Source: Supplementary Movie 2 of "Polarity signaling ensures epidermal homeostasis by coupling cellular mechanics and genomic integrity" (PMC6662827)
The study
The authors delete Par3 in the mouse epidermis and study skin and cultured primary keratinocytes (the main epidermal cell type), asking what this polarity protein does in the maintenance of adult epidermis.

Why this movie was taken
It is one of six matching movies of control or Par3-knockout keratinocytes, given DMSO, Calyculin A or the Rho activator CN03. This one shows primary Par3-knockout keratinocytes from newborn mice with DMSO, the vehicle control, added 1 h before imaging. Cells were put in high calcium for 24 h beforehand to induce cell-cell contacts. All express H2B-GFP, a fluorescent histone that labels chromatin (shown in grey); cell outlines are not labelled. Single panel, widefield microscope, 20x objective, 37 °C. One frame every 10 min; printed clock from 0 to 790 min. Scale bar 50 µm.

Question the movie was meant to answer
How do keratinocytes lacking Par3 go through division, judged from their chromatin, and what do the daughter nuclei look like afterwards?

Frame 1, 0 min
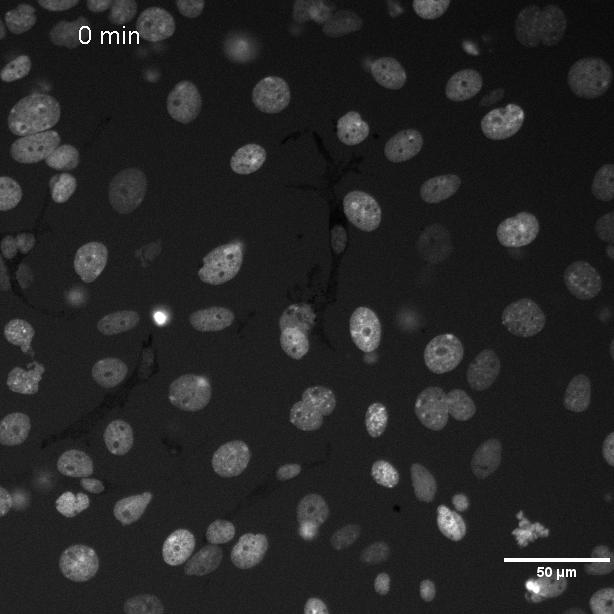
These are primary mouse keratinocytes without Par3, grown as a sheet and held in high calcium for 24 h so that cadherin junctions form and differentiation begins. In other epithelia, Par3 works with Par6 and aPKC at junctions and helps organise cortical actomyosin and orient the spindle. Dividing cells need that cortex to round up, hold the spindle and cleave. The sister movies raise myosin activity through phosphatase inhibition (Calyculin A) or activate Rho, so contractility is probably the suspected link; this DMSO movie gives the untreated knockout baseline. H2B-GFP reports chromatin only, so spindle, cortex and junctions must be inferred.

Most cells are in interphase, with smooth oval nuclei showing dark nucleoli and bright spots, probably the clustered pericentromeric heterochromatin typical of mouse cells. One cell, just above the scale bar, has condensed its chromatin into a ragged clump without a nuclear outline, which fits prometaphase. The population is already uneven: nuclei differ widely in size, several are lobed or notched, and some touch in pairs. Those pairs could be binucleate cells, recent daughters or overlapping neighbours, which a single frame cannot separate. A few small, intensely bright bodies are probably pyknotic nuclei of dying cells. Lobed nuclei may reflect earlier faulty mitoses, but their origin was not filmed.

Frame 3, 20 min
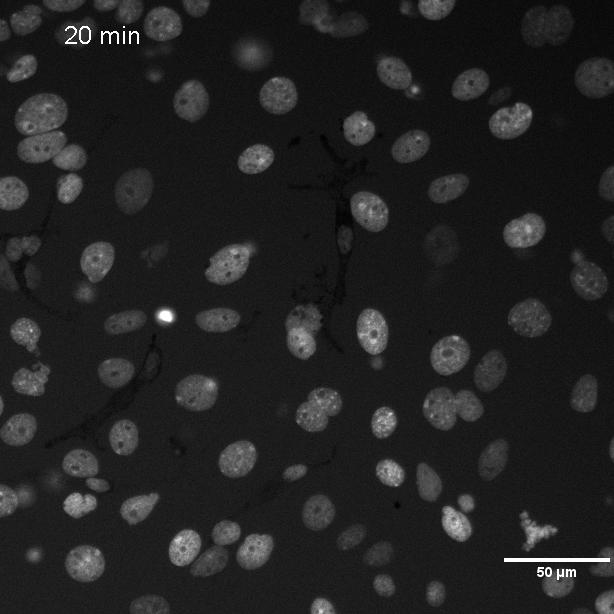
The mitotic cell above the scale bar is still in prometaphase or early metaphase. Its chromosomes have drawn from a broad ragged clump into a slimmer three-armed figure, with no anaphase in 20 min. Microtubules are probably gathering the chromosomes while the spindle checkpoint holds back separation until their kinetochores are properly attached. A bipolar spindle should collect them into a single bar, so the three arms raise the possibility of a tripolar spindle; incomplete congression or a tilted plate could look similar at this stage.

The interphase nuclei keep their shapes apart from a shared drift of the field, and the touching pairs stay together, so they are not brief encounters between passing cells. Two small, coarsely speckled nuclei near the middle could be recent sisters, but their division was not filmed.

Some bright bodies noted earlier vanish from beside intact nuclei within 10 min, so these were probably loose, floating remnants of dead cells rather than attached pyknotic nuclei.

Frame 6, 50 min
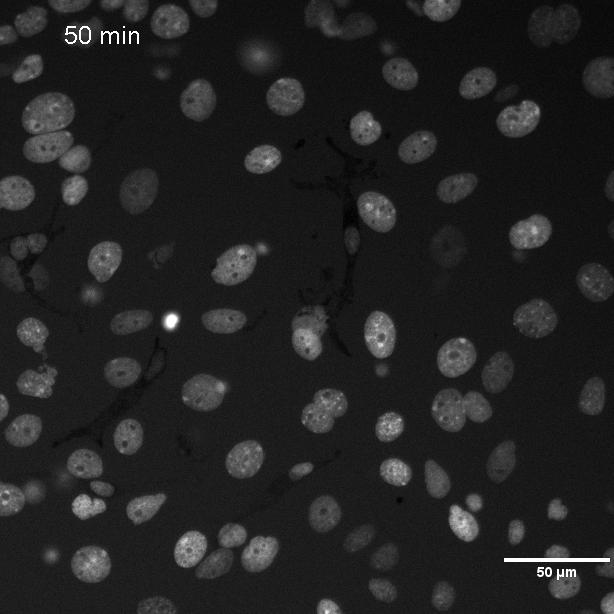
The mitotic cell has gone through a tripolar anaphase, which settles the question left open at 20 min: the three-armed figure was a true Y-shaped metaphase plate. It still holds at 30 min, but by 40 min its chromatin has split into three separate masses, each lying in a gap between two former arms, where a spindle pole would sit. Anaphase therefore began within one 10 min interval, after at least 30 min with condensed chromosomes. The checkpoint was evidently satisfied, as it responds to kinetochore attachment rather than to pole number.

By 50 min the masses are rounder and smoother, fitting telophase, with chromatin starting to decondense and envelopes probably re-forming. A three-way split very likely leaves aneuploid nuclei. Extra centrosomes, perhaps inherited from an earlier failed cytokinesis, or fragmented poles could explain it. Whether three cells, two or one result is unknown without membrane label, and one division cannot tie the defect to Par3 loss. Other nuclei remain in interphase.

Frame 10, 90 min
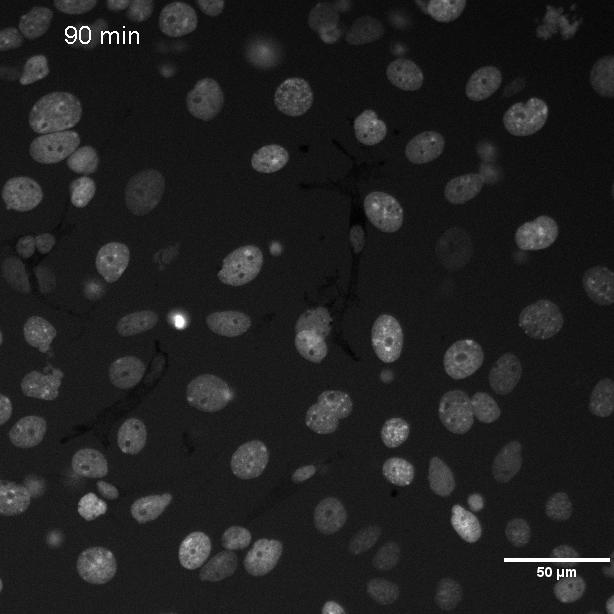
A cell with two touching nuclear outlines has entered mitosis at the top of the field, on the side above the scale bar. Chromatin condenses into speckles in both halves together by 80 min, and by 90 min the outlines are replaced by one ragged, already three-pronged cluster with a few stray chromosomes, so the envelopes have probably broken down within the same 10 min. Such synchrony strongly suggests a shared cytoplasm, where one wave of cyclin B-CDK1 activity would reach all the chromatin. The cell was therefore probably binucleate, although one deeply cleft nucleus would look much the same, and this cannot be extended to the other touching pairs. If the cell arose by failed cytokinesis, it probably carries extra centrosomes and could build a multipolar spindle, a possible route to the kind of tripolar split seen earlier.

The three products of that split have re-formed smooth, rounder interphase nuclei as their chromatin decondensed. They remain apart, which fits separate daughters but does not prove that cytokinesis was completed.

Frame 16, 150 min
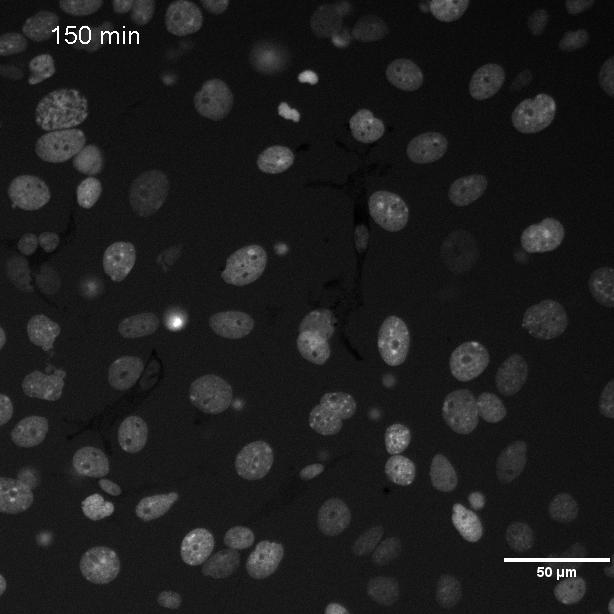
Par3-knockout keratinocytes turn out to divide along both two-way and multipolar routes. One cell near the top, already speckled with condensing chromatin at 90 min, forms a ragged chromosome clump by 110 min, a plate by 120-130 min and two parting bands at 140 min. By 150 min it has two compact, similar masses about 19 µm apart, fitting a bipolar spindle in late anaphase or telophase. Par3 is therefore not strictly required for bipolar segregation.

The probable binucleate cell instead holds a Y-shaped plate until 120 min. At 130 min three condensed masses appear at once, the third at the field edge but in the gap between two former arms, so this was a tripolar anaphase, as extra centrosomes would predict.

The three products of the first tripolar split are diverging. Two stay round, but the third, partly hidden by the scale bar, spreads and dims from 110 min and has lost its round outline by 130-150 min, so a multipolar division may leave misshapen as well as aneuploid nuclei.

On the opposite side, a very large nucleus has condensed its chromatin into coarse threads, entering prophase, while the nucleus touching it stays in interphase. That asynchrony argues for two separate cells. Its size suggests polyploidy, though DNA content was not measured.

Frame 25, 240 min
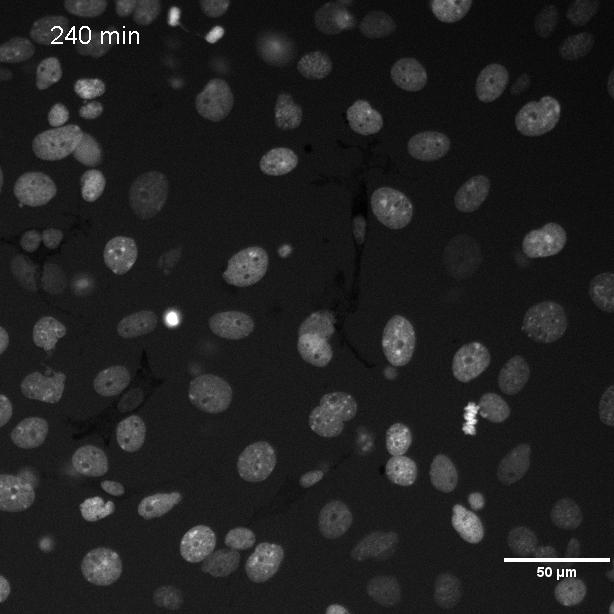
The very large nucleus has completed a tripolar division from a single starting nucleus, so visible binucleation is not a prerequisite for this route. Its threads resolve at 160 min, form a clump with one outlying piece by 170 min and a Y-shaped figure by 200 min. At 210 min the chromosomes spread into an open array, probably early anaphase, and by 220 min they form three unequal masses with a tiny chromatin fragment between them. Three small nuclei of different sizes are re-forming by 240 min. Polyploidy with extra centrosomes would explain this, though neither was measured.

At the top edge, another cell forms a plate by 220 min and separates by 230 min with two chromatin strands still joining the masses. They have stretched to one faint thread by 240 min as the masses move about 21 µm apart, so a bipolar anaphase can also leave chromatin unresolved. Near the scale bar, the larger nucleus of a touching pair condenses by 220 min and forms a single ragged plate by 240 min. Its partner stays in interphase, arguing for separate cells. The earlier bipolar daughters have decondensed and remain apart, one with a notched nucleus. The spreading product of the first tripolar split now shows two lobes, one against a round sister.

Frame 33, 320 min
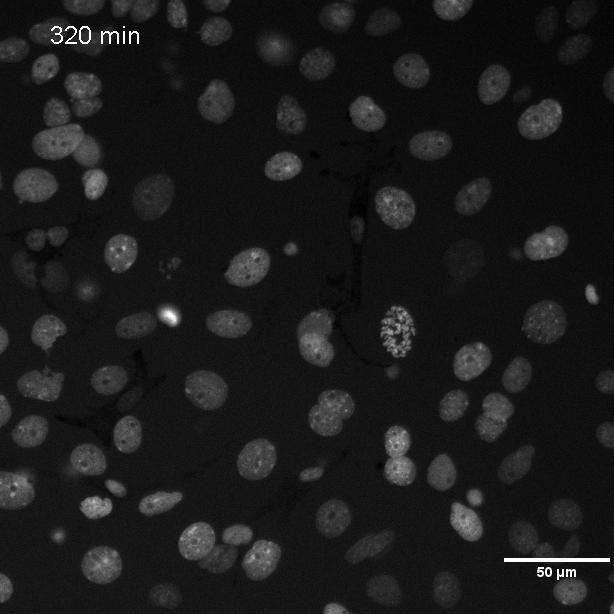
Par3-knockout cells mostly used the two-way route in this interval. Near the scale bar, the plate seen at 240 min separates by 260 min into two similar masses, which decondense into small nuclei by 320 min. One daughter lands against the interphase nucleus that touched its mother, so this touching pair consists of non-sisters. Contact alone therefore cannot identify a binucleate cell.

At the field edge, another cell goes from a chromosome clump at 250 min to anaphase by 280 min, and its daughters form two rounded nuclei. A neighbour condenses by 270 min, forms a plate by 290 min and splits by 310 min, with one daughter mass soon out of view.

The top-edge chromatin thread breaks by 250 min rather than being drawn into one daughter. A tapered stub stays on each nucleus, pointing at its sister, through 320 min, so the bridged chromatin was probably torn and shared between them.

A large oval nucleus gradually condenses from about 280 min into distinct threads, late prophase; spindle polarity is not yet readable.

The earlier tripolar products enlarge but stay three unequal nuclei, two now in contact. A dim, ragged nucleus left of centre fragments from about 270 min, perhaps through apoptosis.

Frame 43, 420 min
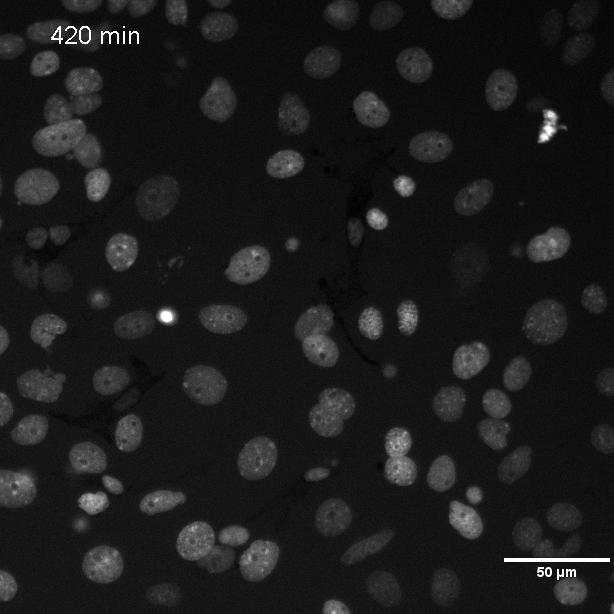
The large nucleus left in late prophase at 320 min has divided in two, showing that a large nucleus does not by itself predict a multipolar spindle in these knockout cells. Its chromosomes line up in a single straight plate by 340 min and stay there through 370 min, probably until the checkpoint is satisfied. By 390 min two similar bar-shaped masses have separated, and by 420 min they are decondensing into oval nuclei about 17 µm apart.

The cell just above it follows, with distinct threads at 350 min, a plate at 370-390 min and two masses by 400 min. These round into similar nuclei, without a visible chromatin bridge. H2B-GFP cannot show whether either pair has completed cytokinesis.

A large, notched nucleus toward the upper right condenses visibly by 390-400 min and has formed an irregular plate by 420 min, with chromatin projecting sideways. These may be late-congressing chromosomes or the start of a third arm; anaphase should distinguish them.

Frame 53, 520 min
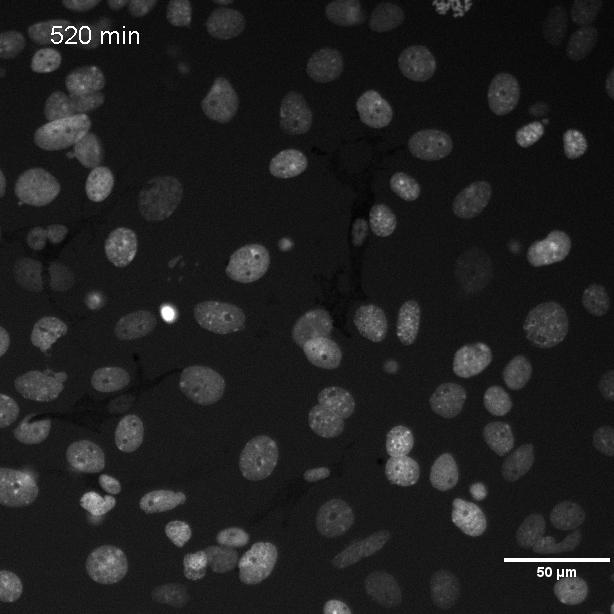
The two cells followed here through anaphase both divided two ways. The notched nucleus at upper right answers the question left at 420 min: its sideways chromatin was not a productive third arm, because by 430 min the chromosomes have separated into two main masses. A small chromatin body lies outside both masses from that first anaphase frame and by 520 min sits against one daughter nucleus, so it is probably a micronucleus from a chromosome that failed to congress. A two-pole outcome can therefore still leave an imperfect product.

The large round nucleus at lower left condenses into distinct threads by 440 min, forms a ragged clump by 450 min, probably after envelope breakdown, and a compact plate by 470 min. Two masses are apart by 480 min, one trailing a chromatin arm toward its sister. The nucleus that forms from it keeps a taper at that place, though no bridge is visible.

The two pairs born near 390-400 min have enlarged into smooth, separate nuclei. By contrast, the lobed product of the first tripolar split is now clearly one curved, horseshoe-shaped nucleus with an end against a round sister, so a tripolar daughter can keep a misshapen nucleus for hours. At the top edge, another cell now shows condensed chromosomes, late prophase or prometaphase.

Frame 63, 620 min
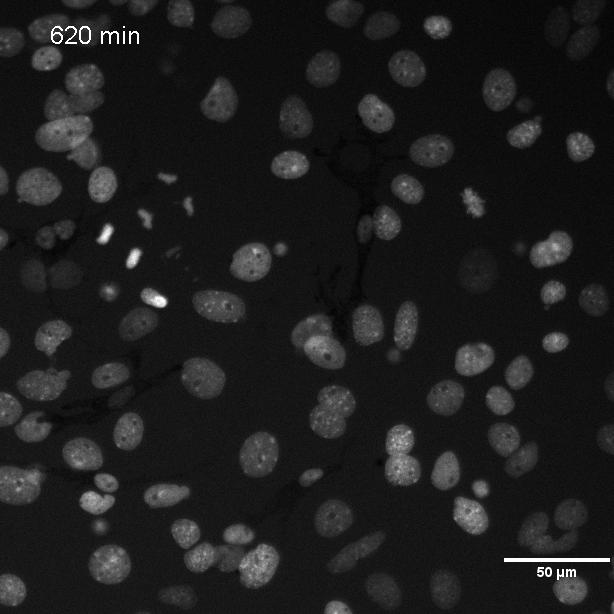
Two neighbouring knockout cells divide almost in step but by different routes, so pole number is probably set within each cell, perhaps by centrosome content, rather than by shared surroundings. The large, dim nucleus at upper left resolves into threads by 570 min and a three-armed figure by 590-600 min. By 620 min it has split into three masses lying in the gaps between the former arms, another tripolar anaphase. The smaller, brighter nucleus beside it forms a ragged plate by 590 min and two masses about 17 µm apart by 620 min. The tripolar cell shows no obvious extra delay, consistent with a satisfied checkpoint.

Toward the right, a large nucleus condenses by 550 min, aligns by 590 min and divides in two at 600 min; its daughters are re-forming, one with a chromatin speck beside it, possibly a micronucleus. Above it, another cell reaches a ragged plate. The top-edge cell leaves one visible daughter nucleus, its sister probably out of view.

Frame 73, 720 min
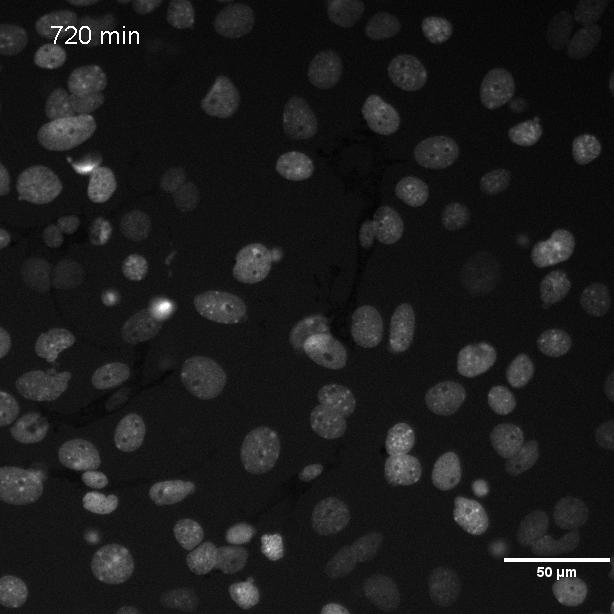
Par3-knockout cells can still run mitosis along the two-way route in about half an hour. A large nucleus near the lower edge, already coarsely speckled at 620 min, resolves into threads by 640 min. By 650 min its chromosomes are scattered, probably just after envelope breakdown; they form a compact plate by 670 min and two masses by 680 min, one trailing a chromatin arm toward its sister. Its daughters lie about 26 µm apart at 720 min, still condensed, and that arm has become a small bud on one of them. The ragged plate on the right also splits in two by 630 min, giving rounded nuclei.

The tripolar cell's three masses have become dim, smooth nuclei. Two touch by about 650 min while the third stays apart, so two may share one cytoplasm after partial cleavage, though they could equally be neighbouring daughters. Of the bipolar neighbour's two daughters, one forms an even, round nucleus while the other loses signal over part of its area; a dark, branched, unlabelled cell lies beside it, so shading by that cell is as likely as damage.

At upper left, a dim nucleus collapses from about 650 min into a bright crescent without forming threads or a plate, probably apoptotic chromatin condensation. Below it, a smooth, bright body present since the start never resolves into chromosomes, fitting a dead cell or its remnant.

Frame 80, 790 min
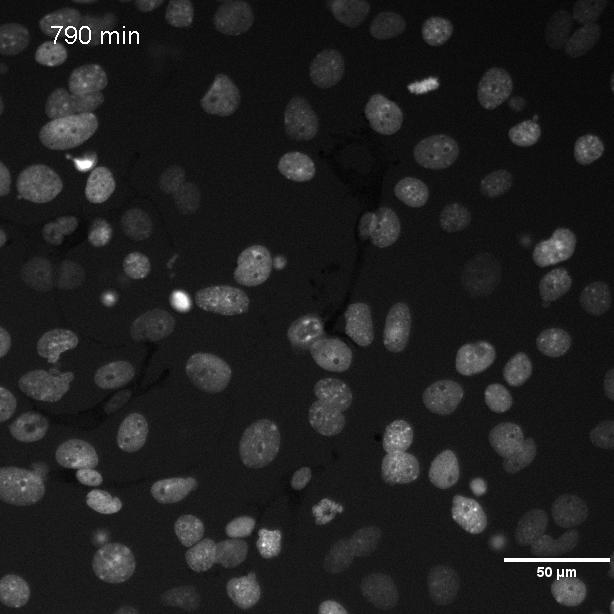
Two more knockout cells enter mitosis late in the recording, and neither has visibly separated its chromosomes when it ends. The upper nucleus becomes a ragged figure by 760 min, then tightens from a plate with projecting ends into a compact bar by 790 min, probably as late chromosomes congress on a bipolar spindle. The dim nucleus near the lower edge shows threads at 740 min, scattered chromosomes at 760 min and an irregular plate by 770-780 min. It then opens into a rosette with a paler centre. The spindle has probably turned toward the viewer, showing the plate face-on; a multipolar array is less likely but not excluded, and H2B-GFP cannot show the poles. Par3 helps orient spindles in some epithelia, but one such turn is no evidence of a defect.

Near the centre, two overlapping nuclei slide into edge contact, and the upper one gathers its chromatin into a few bright blocks as it draws in. The blocks keep brightening after the overlap is gone, so stacking does not explain them. They never become threads or a plate, which fits early apoptosis better than prophase, though the outcome is not filmed.

The knockout population therefore shows both bipolar and tripolar divisions, some leaving unequal or misshapen nuclei or possible micronuclei. Linking these to Par3 loss requires comparison with control cells.

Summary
Par3-knockout keratinocytes keep cycling in high calcium. At division, a nucleus condenses into threads, its envelope probably breaks down, and the spindle gathers the chromosomes before anaphase, which begins between two successive 10 min frames. The first ragged clump gave way to separated masses within about 20-50 min, for two-way and three-way divisions alike, and interphase nuclei followed.

About a dozen cells split visibly in two, for example at 260, 390, 480 and 680 min, and a few more lost a daughter beyond the field edge. Four split in three (40, 130, 210-220 and 620 min), one of them a probable binucleate cell. The Y-shaped chromosome figures before these splits imply three spindle poles. A tripolar and a bipolar cell divided side by side by 620 min, so pole number is probably set within each cell, perhaps by centrosome content. Other cells stayed in interphase, and a few probably died, one collapsing into a bright crescent from about 650 min. Two late mitoses were unfinished at 790 min.

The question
The movie answers this partly. Judged from chromatin, knockout cells condense, align and separate their chromosomes, mostly in two but sometimes in three. The clearest tripolar sequences are 20-50, 90-140, 200-240 and 590-620 min; 340-420 min shows a clean bipolar division. Bipolar daughters are usually smooth, similar oval nuclei, but some are notched, tapered, carry a small chromatin body (520, 620 and 720 min) or keep a stub of a broken bridge (250-320 min). Tripolar daughters are small at first, unequal after the large-nucleus division, probably aneuploid, and one became horseshoe-shaped. H2B-GFP shows neither spindle, cortex nor membranes, so orientation and completed cytokinesis remain unknown.

In the matching control movie, all eleven divisions found looked two-way, although some lay at the field edge. Four tripolar divisions among roughly 18 against none among 11 could easily be chance (Fisher's exact test, p about 0.27), with one field per genotype. Mitotic timing is similar, and lobed nuclei occur in both. Whether loss of Par3 causes the tripolar divisions therefore stays open.

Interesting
First, two touching nuclear outlines condensed together by 80-90 min and divided in three at 130 min. A failed cytokinesis may have doubled the centrosomes. Shared cytoplasm is probable; the centrosome link is a guess. In p53-null tetraploid mouse fibroblasts, inhibiting RhoA or ROCK lowers multipolar division, and active RhoA raises it in tetraploid 3T3 cells [PMC3208627], so contractility could matter for pole number here. Imaging membrane and centrosome markers through two successive divisions would test it.

Second, tripolar products can stay together: those of the very large nucleus remain clustered to 790 min, two from the 620 min split come to touch, and the horseshoe nucleus rests against its sister. Partial cleavage could make new binucleate cells. My confidence is low, because a daughter nucleus touched a non-sister at 320 min and later separated, and two control sisters also came to touch. Membrane and midbody labels, or photoactivating a cytoplasmic dye in one cell, would decide.

Third, small chromatin bodies beside bipolar daughters, one present from 430 to 790 min, may be micronuclei from chromosomes left off the plate. I am moderately sure of that origin, but not that it is a knockout effect: one control cell also kept chromosomes off its plate for tens of minutes and left small bodies beside its daughters. Faster imaging with kinetochore and lamin markers, plus γH2AX for DNA damage, would test origin and consequence, counted in both genotypes.

